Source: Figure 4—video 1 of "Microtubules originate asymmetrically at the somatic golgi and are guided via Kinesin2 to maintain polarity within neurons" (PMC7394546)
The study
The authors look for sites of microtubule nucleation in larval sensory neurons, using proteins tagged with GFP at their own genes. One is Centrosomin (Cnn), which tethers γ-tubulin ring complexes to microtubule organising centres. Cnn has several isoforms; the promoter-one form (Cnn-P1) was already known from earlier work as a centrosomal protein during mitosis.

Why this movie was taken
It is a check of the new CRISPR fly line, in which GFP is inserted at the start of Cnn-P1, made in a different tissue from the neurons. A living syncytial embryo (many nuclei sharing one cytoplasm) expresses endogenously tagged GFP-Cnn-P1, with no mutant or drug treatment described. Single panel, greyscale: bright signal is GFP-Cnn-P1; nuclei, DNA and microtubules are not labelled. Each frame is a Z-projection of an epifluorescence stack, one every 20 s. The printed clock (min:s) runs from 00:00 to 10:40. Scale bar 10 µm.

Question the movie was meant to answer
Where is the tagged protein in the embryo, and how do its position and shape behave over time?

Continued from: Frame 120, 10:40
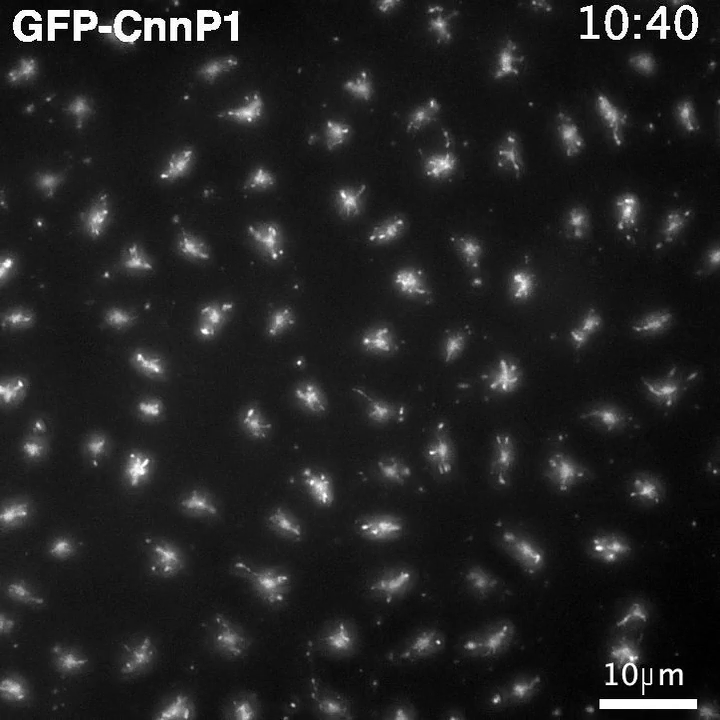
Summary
Centrosomes organise microtubules for the embryo's shared-cytoplasm nuclei. Each wraps its centrioles in a scaffold that Cnn helps build and that, from other work, recruits γ-tubulin complexes. At 00:00 about 47 single centrosomes carried ragged, flared scaffolds. Sixteen pairs of them then behaved like the two poles of one spindle. They parted from about 9.5 to 12.9 µm by 02:00, crept to 13.7 µm by 02:40, ran to 17.6 µm by 04:00 at nearly 4 µm/min, and fell back to 14.7 µm by 06:20. Meanwhile poles of neighbouring spindles closed, then parted. This sequence fits spindle assembly, metaphase, anaphase B and telophase. Scaffolds became moderately more compact by 02:20, while Cnn signal at their centres rose by about a quarter by 03:00. During anaphase they stretched across the spindle axis, and from 05:00 they loosened into beads and strands. Splitting began around 06:20, with a median near 07:00, and was nearly complete by 08:40. Partners first separated at about 2 µm/min, slowed near 6 µm, and the last bridged scaffolds were parting at 10:40. The daughters were flared and shed particles, as expected in the next interphase. DNA and spindles are unlabelled, so the stages are inferred from pole movement.

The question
Tagged Cnn-P1 is concentrated at discrete bodies with centrosome-like number, spacing and behaviour, with little signal in the cytoplasm apart from small particles. It stays there throughout: flared at 00:00, more compact at 02:20, stretched at 04:00, loosened at 05:40, mostly paired at 08:40, and separated and flared at 10:40. The near-synchronous separation of pole partners followed by their recoil shows that the tagged bodies move as mitotic spindle poles should. The movie therefore answers clearly where the protein is and how its position and shape change, and gives a good but indirect match to the cell cycle, because no DNA, centriole or microtubule marker is present. Without an untagged comparison, it supports normal localisation but does not prove full function, and it says nothing about neurons.

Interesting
1. Late-splitting scaffolds open into rings or beaded bridges before breaking (08:40–10:40). Cnn may hold centriole partners together until pulling overcomes its cohesion. The bridges are clear; their mechanical role is a guess. Cutting them with a laser, or inhibiting kinesin-5 or dynein, while imaging a centriole marker would test it.

2. Scaffolds flatten at about 75° to the spindle during anaphase, and most later split roughly across that axis too. The orientation is well supported. Astral pulling might set both, or the centriole pair might already lie that way. A centriole marker with cutting of astral microtubules would separate these.

3. Partners receive modestly unequal amounts of Cnn at splitting, typically about 60 to 40. The older centriole might keep more scaffold, or the break might fall at random. Focus affects brightness, so confidence is moderate. Confocal tracking with a centriole-age marker would show whether it is consistent.

4. Arms lengthen and withdraw within tens of seconds, and some break into particles, one string reaching about 6 µm (09:20–10:40). These could carry nucleating material along microtubules or be inert debris. Shedding is well supported; its function is unknown. Imaging with γ-tubulin and EB1 would test for nucleation, and acute microtubule depolymerisation would test transport.

